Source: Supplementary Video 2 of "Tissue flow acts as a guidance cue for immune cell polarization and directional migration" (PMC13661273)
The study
The authors dissect the anterior ventral blood island, the source of embryonic myeloid (EM) cells, the first immune cells, from Xenopus laevis embryos at about stage 18. They culture it on a fibronectin-coated dish, with the ectoderm layer on top and the mesoderm containing the EM precursors facing the fibronectin, and study how EM cells migrate.

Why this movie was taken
It is part of the basic description of the explant system; no treatment is mentioned. It is high-resolution live imaging, probably an Airyscan confocal z-stack (40x oil lens, 1 µm steps). Left panel: maximum projection. Right panel: 3D reconstruction of the same field, tilted view. Orange is most likely the labelled EM cells and blue the ectodermal cells (probably a membrane marker); the exact markers are not stated for this movie. The printed clock runs from 0 to 2448 s over 137 frames, about 18 s per frame. Scale bars 20 µm.

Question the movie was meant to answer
How do EM cells move and change shape inside the explant, in the plane and in depth, and how are they placed relative to the surrounding ectodermal cells?

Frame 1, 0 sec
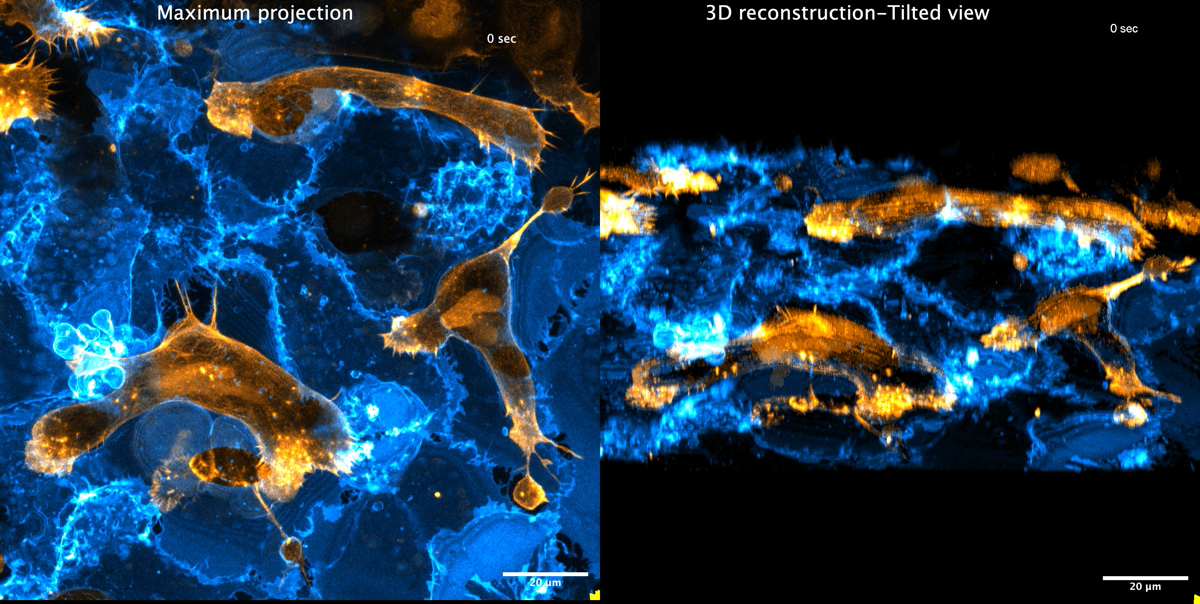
Embryonic myeloid (EM) cells are the frog embryo's first immune cells. They form in the anterior ventral blood island and, as known from other work, spread through the embryo before a functional vasculature exists [PMC13607135], moving through tight spaces between tissues. The explant recreates such a confined setting, with EM cells between ectoderm and fibronectin. To advance, an EM cell must extend actin-driven protrusions, gain a hold, pull its nucleus and cytoplasm through, and release its rear. The movie asks how it does this in plane and in depth.

The EM cells are already polarised and spread, so motility was probably under way before recording. One is stretched into a long strap with a spiky, fringed end. Another has several arms, some thinning into stalks with swollen tips. The large central cell arches around two dimmer, rounded EM cells, ending in ruffled feet, while taut tethers on its convex side could be retraction fibres or filopodia. A neighbouring ectodermal cell carries balloon-like blebs, from cortical contraction or perhaps damage, and EM label from the central cell already lies across it.

EM and ectodermal signals coincide over parts of the EM cells, so the two tissues are stacked there. Elsewhere an EM cell has no ectodermal membrane above or below it in the imaged depth, so it fills a gap in the ectoderm. Direction of travel cannot yet be judged.

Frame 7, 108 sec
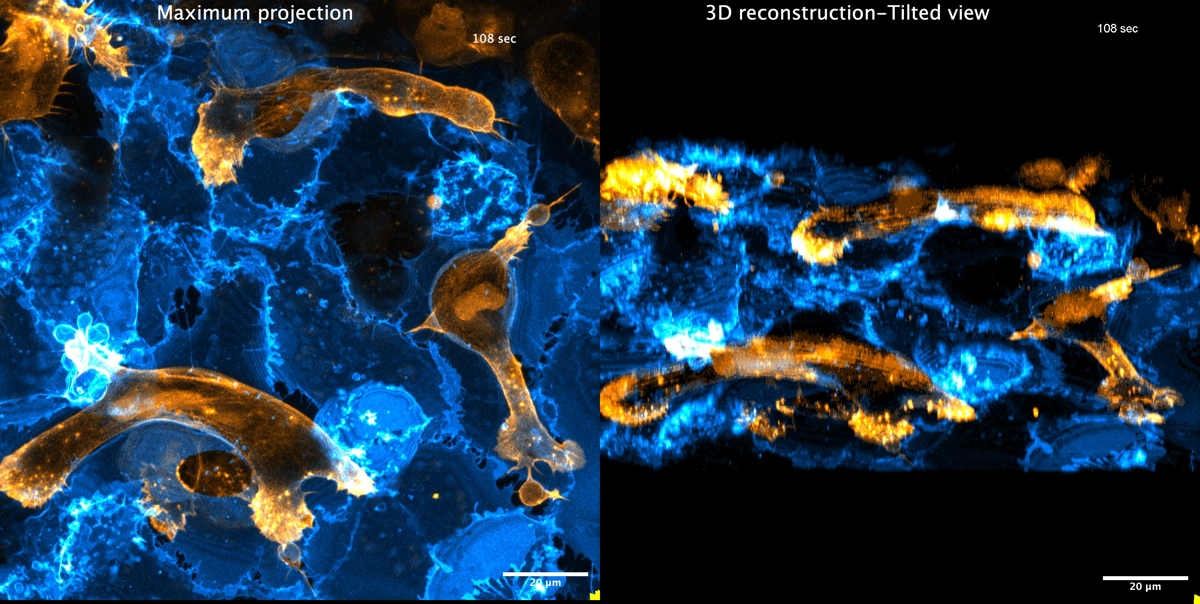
The EM cells now reveal their polarity by building protrusions at some ends while releasing others. The large central cell loses its convex tethers one by one over about a minute, and the peak they held up flattens into a smooth arch. This favours retraction fibres over exploratory filopodia: the adhesions probably gave way under actomyosin tension. Its left arm meanwhile advances about 6 µm and its opposite foot splits into two lobes, so competing fronts are stretching the same body.

The strap-shaped cell pulls in its spiky end by roughly 12 µm, leaving it blunt, while its broad opposite end turns sharply and spreads in a new direction. The fringe was therefore at the rear. A rounded bulge beside the broad end carries the same EM label as the strap, so it is part of this cell, overlapped there by ectodermal membrane. The branched cell shrinks its side arm to a point as its body rounds up and its lower foot widens around the swollen tip, suggesting that it is abandoning one route and investing in another. The ectodermal cell's blebs persist, with no clear effect on the passing EM cell.

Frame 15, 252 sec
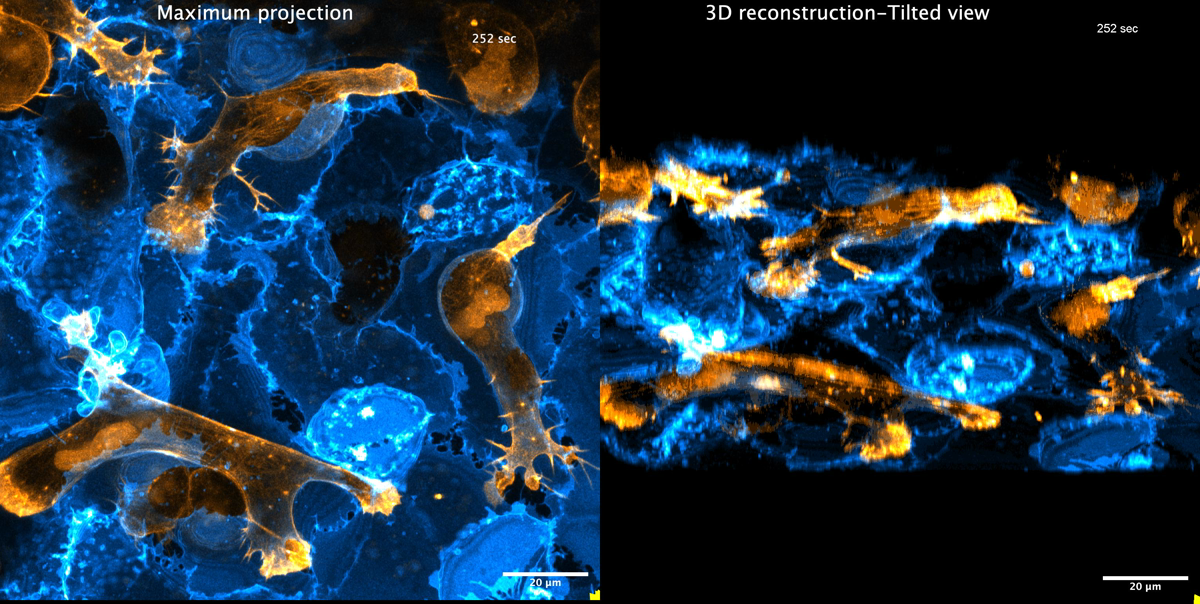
The EM cells now show two different phases of migration. The strap-shaped cell is translocating: its blunt rear advances roughly 20 µm in 144 s, trailing short retraction fibres, which confirms its direction. Meanwhile its front divides into spiky and broad lobes plus a thin, branched arm, and the lower lobe becomes the furthest-reaching. Rear contraction probably drives the body forward while actin-rich lobes sample different gaps.

The branched cell absorbs its side arm by 162 s and swaps the swollen tips of its lower foot for a fan of spikes. Its neck widens, but its nucleus barely moves, so cytoplasm has probably entered the new route first while the upper arm still anchors the cell.

The central cell remains in a tug-of-war between fronts, but its contents have begun to choose. Both lobes of its split foot advance about 7 µm, yet its nucleus, distinct from 162 s, moves about 18 µm over the interval into the opposite arm. The peak beside the blebbing ectodermal cell is the base of a third, slender arm, which already lies across that cell and carries a ruffled tip by about 162–198 s.

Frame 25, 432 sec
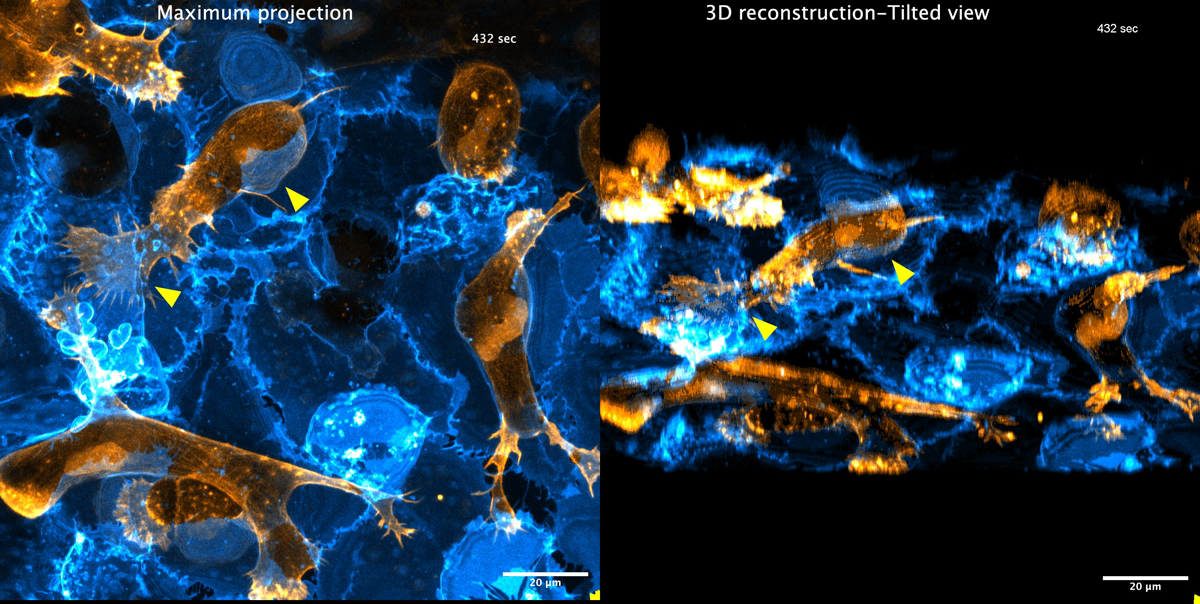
The strap-shaped EM cell now pulls its rear forward by more than 25 µm in 180 s, rounding it onto a single retraction fibre. Its front flattens into a thin, spiky fan joined to the body by a narrower neck. Ectodermal membrane now overlaps both the fan and the rear of the body (arrowheads), covering over half of the cell by 342 s, so the cell is probably sliding over or under ectoderm as well as past a constriction. Its side arm stays behind as a thin process, probably a failed exploratory branch.

The branched cell commits further: its nucleus follows about 8 µm into the neck and the bulge slims, while its spiky foot forks into two arms, one ending on an ectodermal cell. The upper arm still holds.

The central cell advances its lower foot and thins the other into a spiky branch, and keeps its slender arm across the blebbing cell. One of the two rounded EM cells beneath its arch spreads its own fan. Another rounded EM cell grows a spiky fringe against ectoderm from about 342 s, becoming polarised.

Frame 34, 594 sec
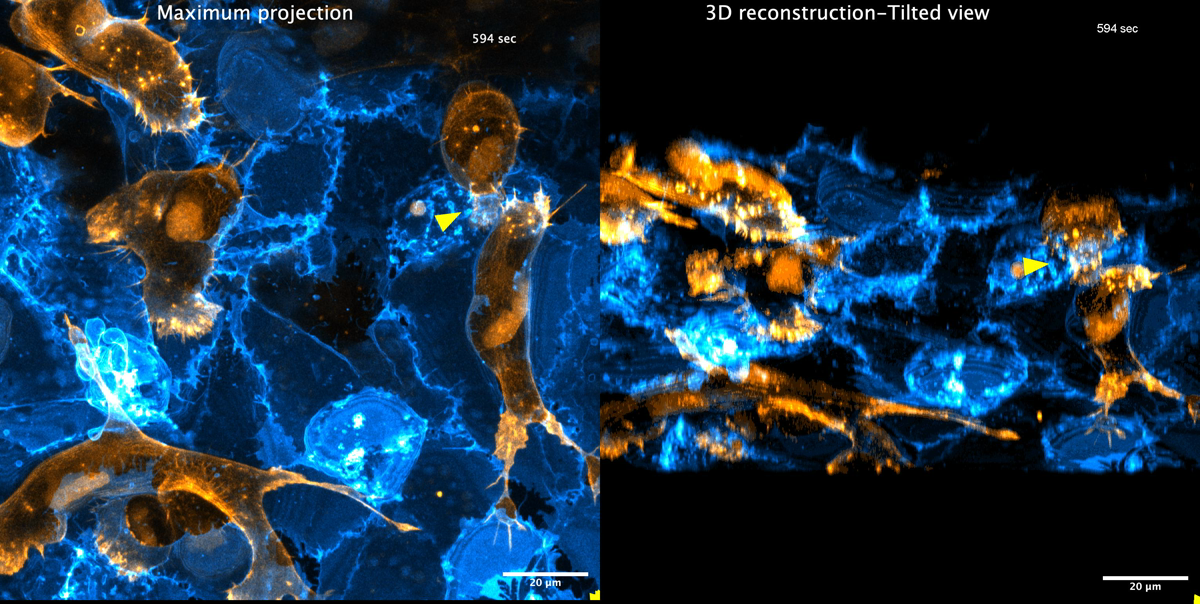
The strap-shaped EM cell abandons the route beyond the constriction and chooses a wider one. Its thin forward fan persists until about 504 s, then shrinks away by 576 s without the nucleus ever following. Meanwhile the body draws its rear forward about 19 µm and builds two spiky lobes from its own front. The lower lobe advances about 20 µm alongside the blebbing ectodermal cell, and the two lobes hold the cell open into a triangle. Probably the nucleus resisted the narrow gap, so contractile force reeled in the fan while actin assembly shifted to new fronts.

The rounded EM cell pushes a thin protrusion over ectoderm toward the branched cell, and by 594 s the two appear to touch. The branched cell's upper end broadens and turns spiky while its lower arms thin to stalks and its nucleus stays put, so its commitment to the lower route now looks premature.

The central cell's slender arm over the blebbing cell and its spiky side branch taper, suggesting weakening exploration, while its left foot spreads.

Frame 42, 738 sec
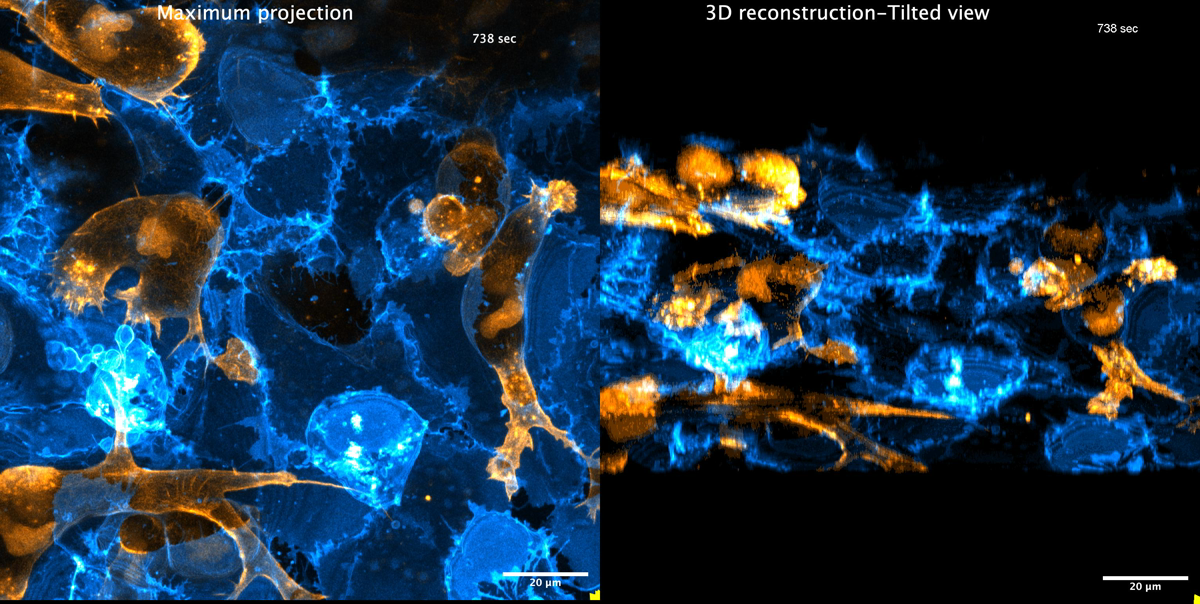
The rounded EM cell now pours itself through a narrow neck, about 7 µm wide at 594 s and over 10 µm by 666 s. Its thin protrusion, marked by the arrowhead, fills with cytoplasm from about 630–648 s, then turns away from the branched cell and by 720 s curls into a cup-like ruffle beside a small round body. Its rear meanwhile shrinks and advances about 11 µm, so rear contraction probably drives contents into the protrusion. The cup could be phagocytic or simply a curled leading edge: the small body carries EM label and has sat there since recording began, and no engulfment is visible.

The strap-shaped cell reverses its choice again: its lower lobe thins to a stalk with a swollen tip while the other lobe spreads into a fan, and its nucleus shifts about 8 µm that way, briefly indented. Here nuclear movement accompanies the winning front.

The central cell's tapered side branch collapses to a taut thread, as expected for weakening exploration. The branched cell remains undecided: its upper end blossoms into a ruffle while its lower foot leaves the ectodermal cell yet thickens, with its nucleus still in place.

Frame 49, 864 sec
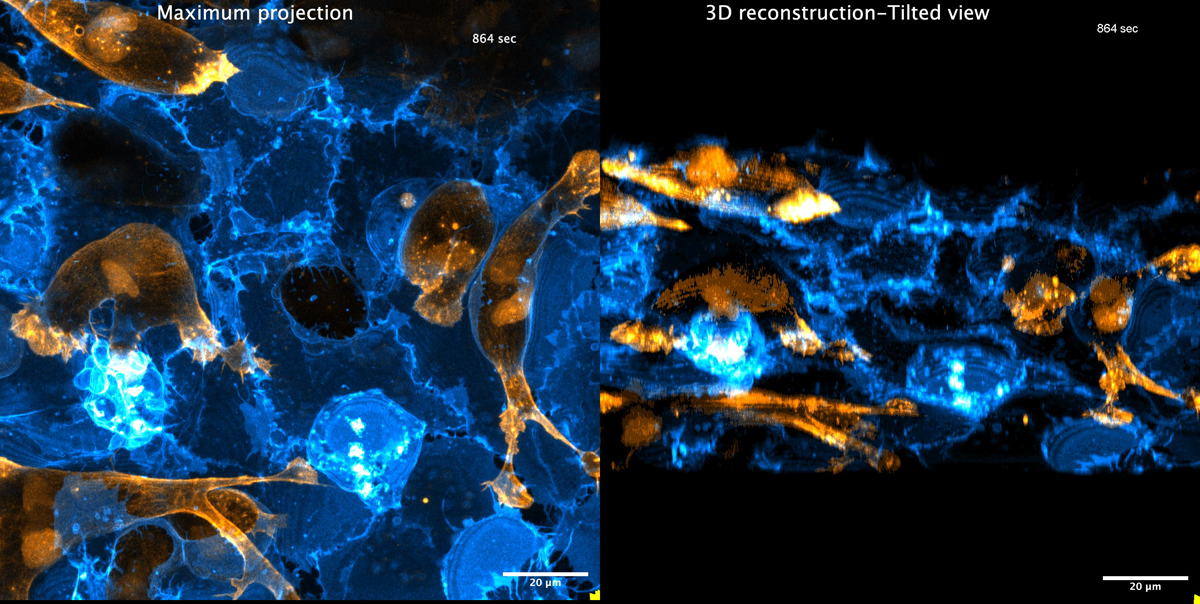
The strap-shaped EM cell now translocates as a whole, drawing its trailing corner in until its back is a smooth dome. Its nucleus moves about 12 µm toward the blebbing ectodermal cell, and the body straddles that cell with a foot on either side and a short middle lobe lying across the cell itself. In the tilted view the body lies at a different depth from its feet, so the ectodermal cell is probably an obstacle it is crossing. The lobe that had thinned to a stalk is revived as a spiky foot, showing that its thinning was reversible. The central cell withdraws its arm from the same ectodermal cell by 828 s, yet flares the tip of its side arm.

The rounded EM cell clears its narrow waist by about 792 s, gathers into an oval and grows a new ruffle at its lower end. The small round body stays outside, so the cup was more likely a curled leading edge than phagocytosis.

The branched cell broadens its upper arm while its lower stalk thins, favouring the upper route, though its nucleus has barely shifted. Another EM cell condenses its broad front into a narrow, ruffled tip.

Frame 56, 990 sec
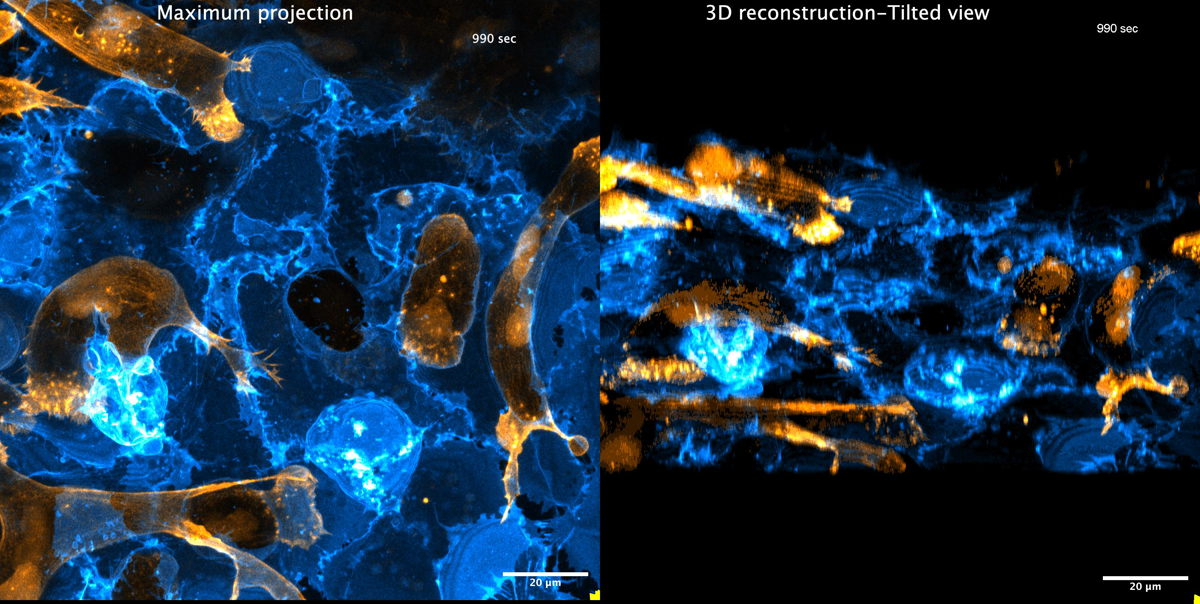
The strap-shaped EM cell now resolves its straddle by committing to one side of the blebbing ectodermal cell. Its broad, ruffled foot advances about 16 µm while the opposite foot thins to a taut, spiky stalk. The dome-shaped rear follows about 8 µm, and the nucleus shifts roughly 10 µm toward the advancing foot, hooking over a raised ectodermal process from about 936 s. The EM cell is slit around this process, so the neighbour probably indents its deformable nucleus.

The rounded EM cell is indented only slightly, to about 15 µm against 20 µm at its widest at 936 s, then straightens into a rod with its front about 10 µm further on. The branched cell's lower foot collapses to a thread while its nucleus becomes two-lobed by 954 s, one lobe now lying in the upper arm, which strengthens the case for the upper route.

The upper EM cell redirects its ruffled tip around a round ectodermal neighbour, leaving a small spiky remnant on it. Beneath the central cell's arch, one of the two EM cells spreads a broad fan outward.

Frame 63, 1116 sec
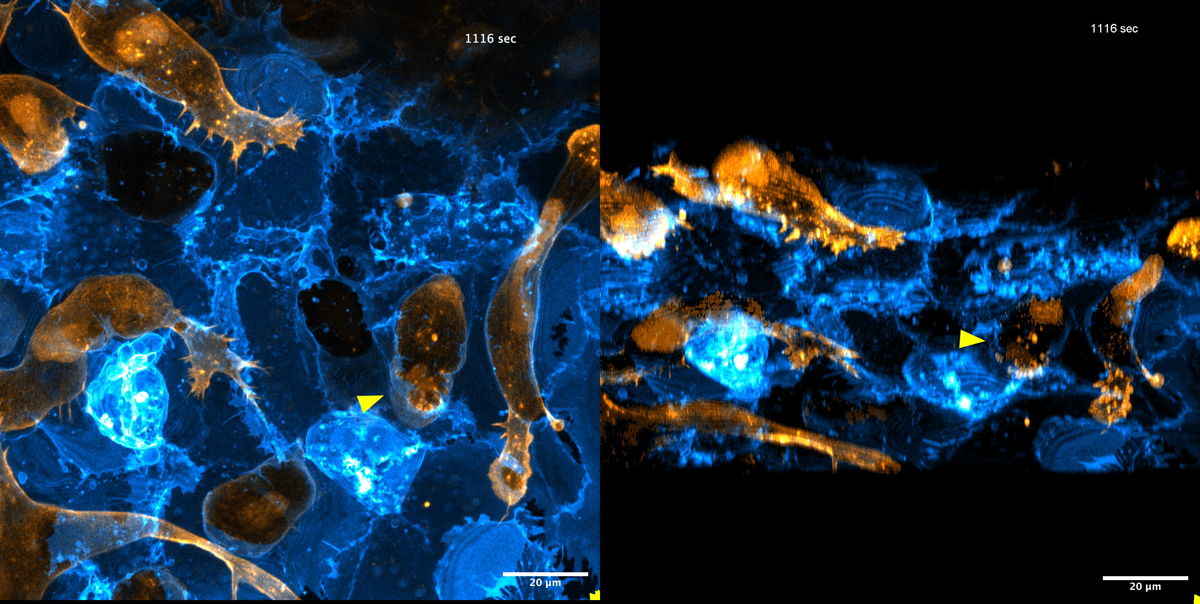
The EM cells now turn stalled searching into net movement by releasing old attachments. The branched cell makes the clearest choice: its two-lobed nucleus empties its lower lobe into the upper one, stretching to about 19 µm, and by 1116 s lies almost wholly in the slender upper arm. The nucleus has thus squeezed into the upper route even though the lower foot refills into a ringed bulb.

The upper EM cell absorbs its remnant on the round ectodermal neighbour, extends its spiky front roughly 18 µm past it and shrinks its rear to a spiky tail, while its nucleus follows about 6 µm. The central cell's upper arm recoils over 20 µm between 990 and 1044 s, as expected when an adhesion fails under tension. The EM cell beneath it loses its fan by 1080 s and rounds into a smooth oval, perhaps relieved of contact or simply depolarising.

The strap-shaped cell carries its nucleus about 11 µm further round the blebbing ectodermal cell, yet its opposite stalk reopens into a spiky foot. The rounded EM cell advances about 14 µm at both ends. Its pale front, marked by the arrowhead, carries both EM and ectodermal signal, so it is sliding over or under ectoderm.

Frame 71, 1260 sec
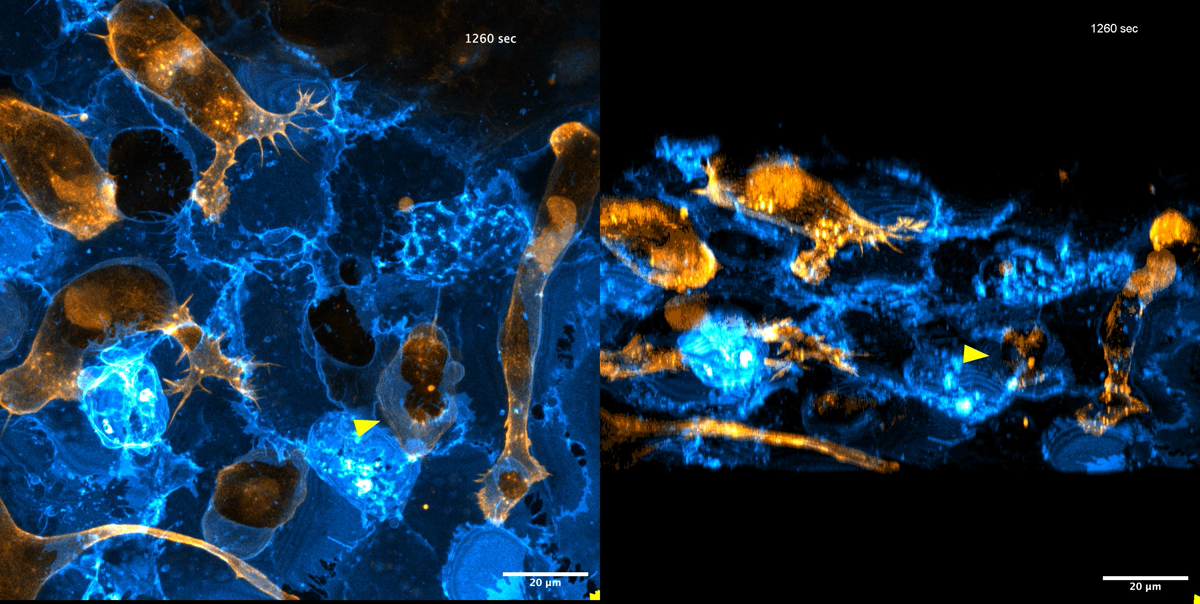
The EM cells again divide their fronts, showing that commitment to a route stays reversible. The upper EM cell had one leading edge, but from about 1134 s it builds a second foot that advances roughly 15 µm away from the first, now fanned into spikes. Its nucleus still moves forward, so the body is being drawn toward the fork.

The strap-shaped cell's nucleus backs up about 10 µm and rounds beside the blebbing ectodermal cell while its reopened spiky foot persists, so the earlier commitment was premature. Another EM cell advances about 18 µm with a smooth, blunt front, its nucleus close behind, and presses against a barely labelled round neighbour.

The rounded EM cell draws in its rear about 11 µm, leaving a thin tail, and advances its front about 9 µm. Ectodermal membrane comes to overlap about 70% of it, up from 40% at 1116 s, so its dark, granular core is only the part still in a gap in the ectoderm. The cell itself stays at least 14 µm wide across its middle, so it is probably sliding between layers. The oval cell beneath the central arch is overlapped in the same way. The branched cell loses its side spur and turns its bulb into a spiky foot.

